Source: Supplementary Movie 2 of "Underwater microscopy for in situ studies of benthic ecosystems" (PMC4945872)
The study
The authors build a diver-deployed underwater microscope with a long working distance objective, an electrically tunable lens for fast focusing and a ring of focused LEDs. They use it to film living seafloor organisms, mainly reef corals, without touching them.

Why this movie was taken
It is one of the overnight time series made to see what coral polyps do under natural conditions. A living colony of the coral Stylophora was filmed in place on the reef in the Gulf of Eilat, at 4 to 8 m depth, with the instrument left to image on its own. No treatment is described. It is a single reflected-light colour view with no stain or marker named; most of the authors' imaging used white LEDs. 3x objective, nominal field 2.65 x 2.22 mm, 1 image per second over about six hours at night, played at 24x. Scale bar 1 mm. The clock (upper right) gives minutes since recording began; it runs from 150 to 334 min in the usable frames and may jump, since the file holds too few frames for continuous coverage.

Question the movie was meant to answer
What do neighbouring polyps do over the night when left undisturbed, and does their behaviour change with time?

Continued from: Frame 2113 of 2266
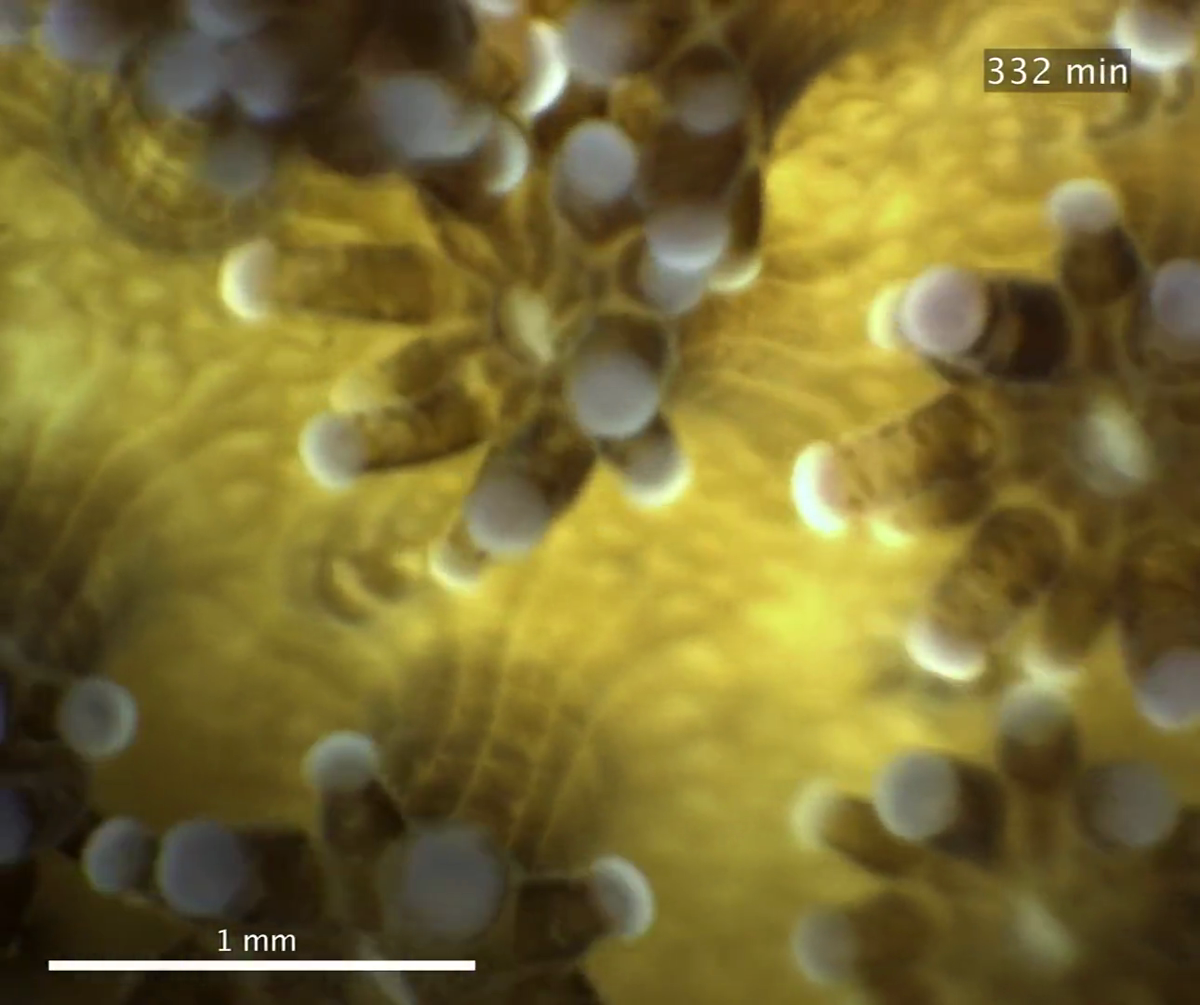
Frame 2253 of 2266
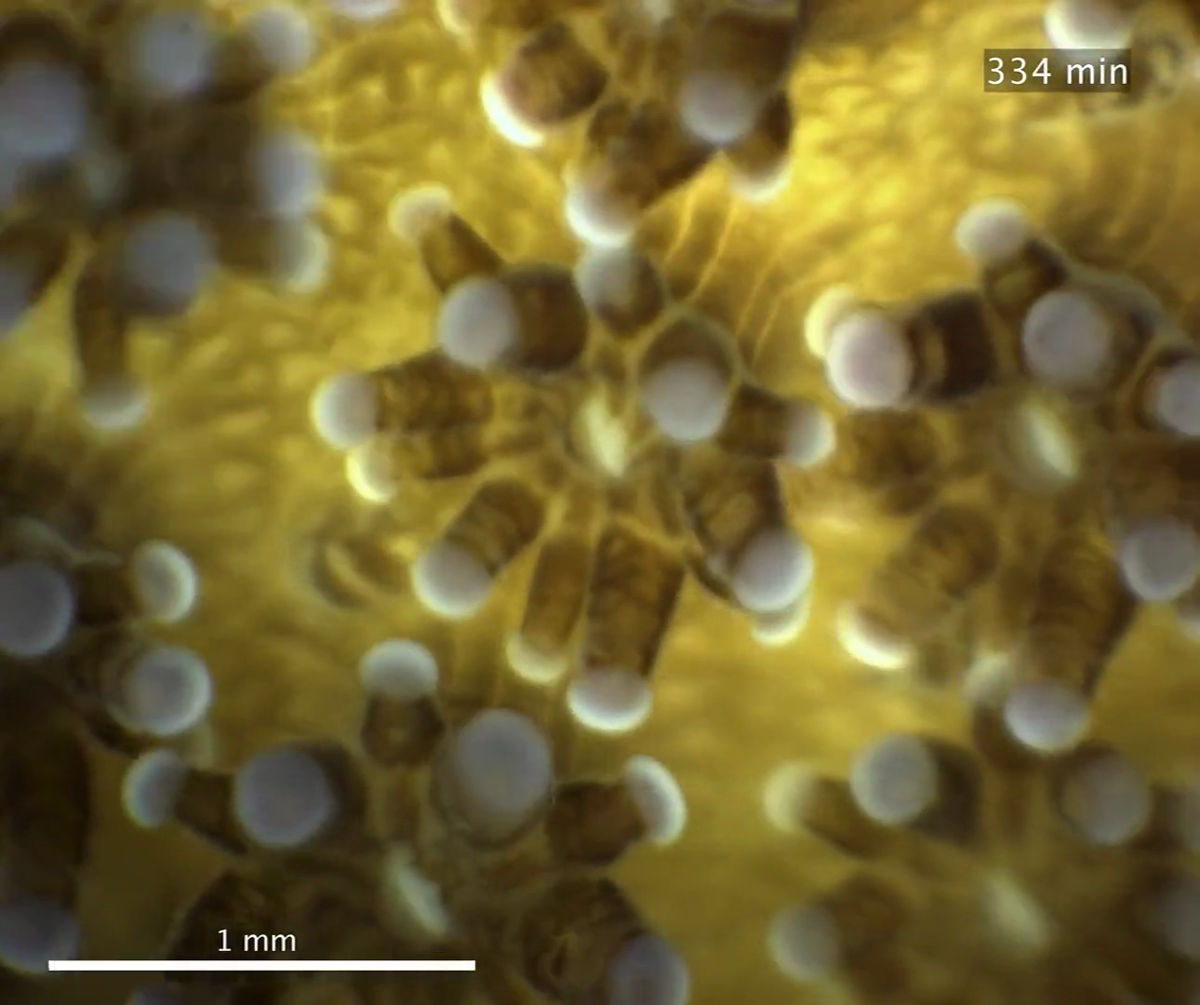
The upper-left bout ends, and the polyps return to the feeding-ready posture. The upper-left polyp had probably tipped toward the upper polyp rather than simply away, because their tentacles stay crowded together until about 333 min. Its crown then pulls clear and opens by 334 min. The central polyp becomes a full rosette, and the lower polyp straightens its line-marked column and shows its slit mouth again, so both probably relax one-sided contraction while staying inflated.

Midway, the central, right-hand and lower polyps briefly lean the same way and rebound within about 20 s. Surge probably contributes here, although the lower-right polyp barely moves.

The central mouth is a compact slit, not broad as after its bout with the right-hand polyp, so this encounter offers little support for mouth-level exchange. An upper-polyp acrosphere now meets or overlaps a central one, without an obvious new bend. Undisturbed neighbours thus bend, meet and part repeatedly, but these selected clips cannot show a trend through the night.

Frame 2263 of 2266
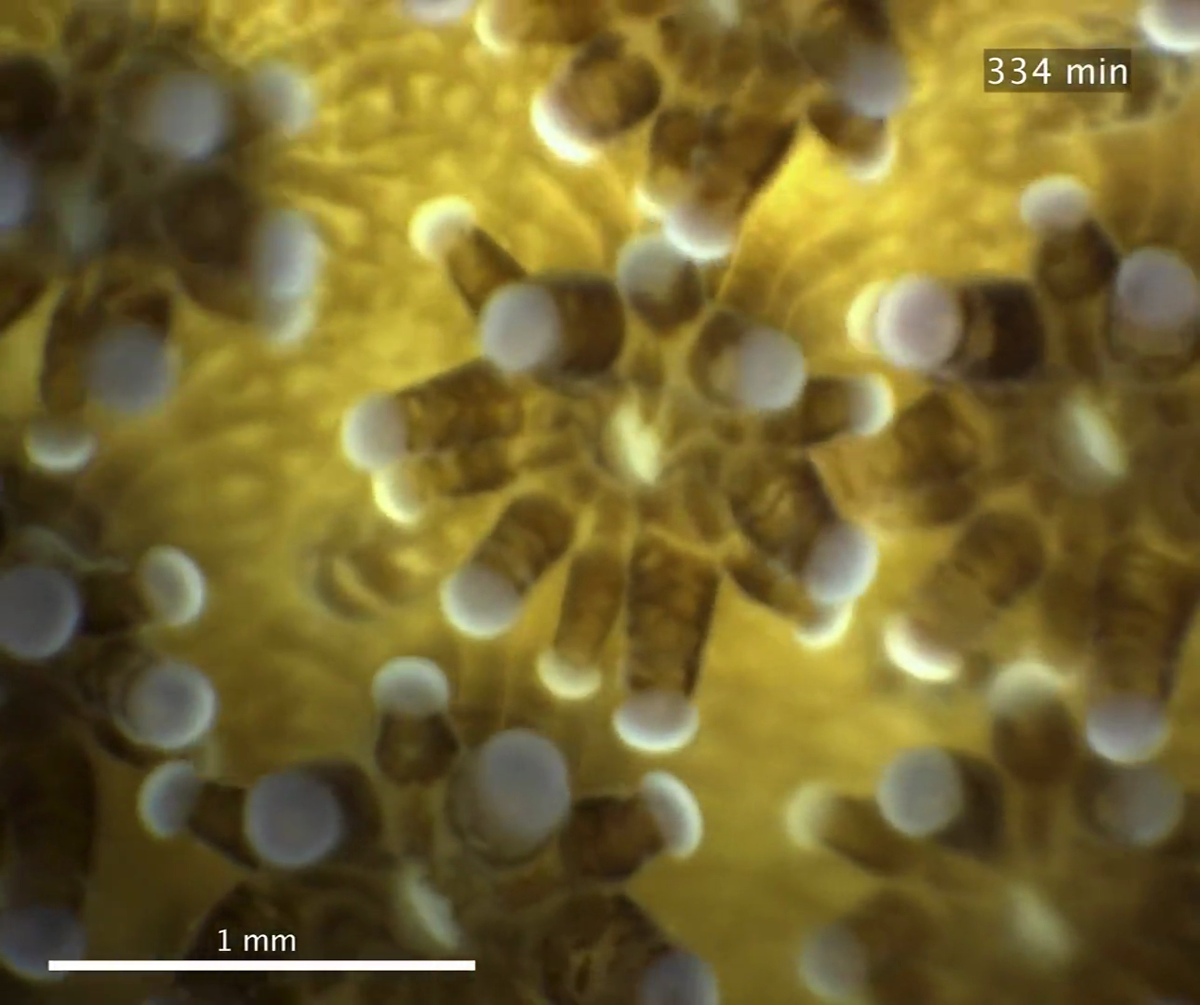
Surge probably rocks the open polyps over this last 10 s or so, without starting another bout. The central, right-hand, upper and, more slightly, lower-right crowns drift the same way, while a fold in the coenosarc beside the central polyp stays put, so the columns are swaying rather than the view moving. The lower polyp dips away and rebounds within seconds. The upper-left polyp instead tilts toward the left-edge polyp, so some independent muscle control may persist.

The upper polyp's crown travels farther than the central one, and its acrosphere slides across the central polyp's tip without visibly stretching either tentacle. That argues against firm adhesion, and again shows that overlap need not trigger a bend.

The central mouth remains a compact slit and no prey is evident. The record thus ends with the polyps expanded and feeding-ready, the state they resume between bouts; the bouts' purpose remains unproven, though mouth-level exchange is still plausible for the closest one.

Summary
Stylophora* polyps are water-filled columns joined by coenosarc, and the movie fits each one steering itself with its own muscles and nerve net, with surge rocking them all. One-sided contraction probably bends a column without deflating it, and gut pressure straightens it when the muscle relaxes. At 150 min the polyps are expanded and feeding-ready. Late in minute 151 the central and upper-left polyps bow together within seconds; others join and leave. This last pair parts its oral discs late in minute 158, both mouths broad and pale, and its tentacles by 160 min. At 161-162 min the central polyp leans toward its right-hand neighbour instead. After a gap, the right-hand polyp is bowed at 298 min and parts from a lower-right partner at 302 min. At about 320 min the central and right-hand polyps swing together, their mouth regions nearly adjoin at 322 min, and they separate by 323 min. In minute 328 the right-hand polyp abruptly folds tentacles against an everting mouth, as in feeding, and reopens by 332 min. The upper-left polyp approaches the central one around 331 min and is free by 334 min. The polyps end expanded.

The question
The movie answers this partly. It shows clearly that undisturbed neighbours bend toward one another, bring their crowns together for a few minutes, part and sometimes change partners, while others stay open (frames 188–903, 1218–1323, 1418–1658 and 1833–2253). The central and right-hand polyps lean together at 162 min and again at about 320 min, so encounters can recur. Posture therefore changes from minute to minute, but any trend through the night is unanswered: the clock jumps from 162 to 298 min, and the title cards (frames 908, 1328 and 1698) suggest chosen episodes. The purpose also remains open. Small dark or glinting bodies, probably tiny animals, pass among the polyps during bouts (about 152–154, 298–299 and 322 min), so prey may be within reach, but no capture or transfer is seen. In the authors' lab film of Artemia-fed *Stylophora*, a neighbour adopts the same bow and crown-to-crown posture over held prey, which makes shared feeding a serious candidate.

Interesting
First, mouth regions look broad and pale after several separations (158–161, 303 and 323 min), and shrink to slits later when followed. The right-hand mouth did the same around its folded tentacles at 328–332 min, without a clear partner. This could mean everted lips, or mucus or food shared between mouths. I am fairly sure of the swelling but unsure of exchange. Feeding one polyp labelled particles and tracking them into its partner, compared with coenosarc transport to non-partners, would test it.

Second, overlapping tentacles sometimes precede a swing (161 min) but often do not (301 and 334 min), so touch alone seems insufficient. Prey, a chemical cue or the polyp's internal state may gate the response. I am fairly sure of the mismatch, not its cause. Touching tips with inert, food-coated or clonemate-mucus-coated probes would test it.

Third, one polyp can bend while neighbours stay upright, suggesting that nervous signals can be confined locally. Yet some bends start within about 3 s, as several polyps lurch together (151 and 161 min), so surge or a shared stimulus may set them off. I am moderately confident of local control of how long a bend is held, less so of its trigger. Continuous tracking with simultaneous flow measurement, then calcium imaging if feasible, would separate them.

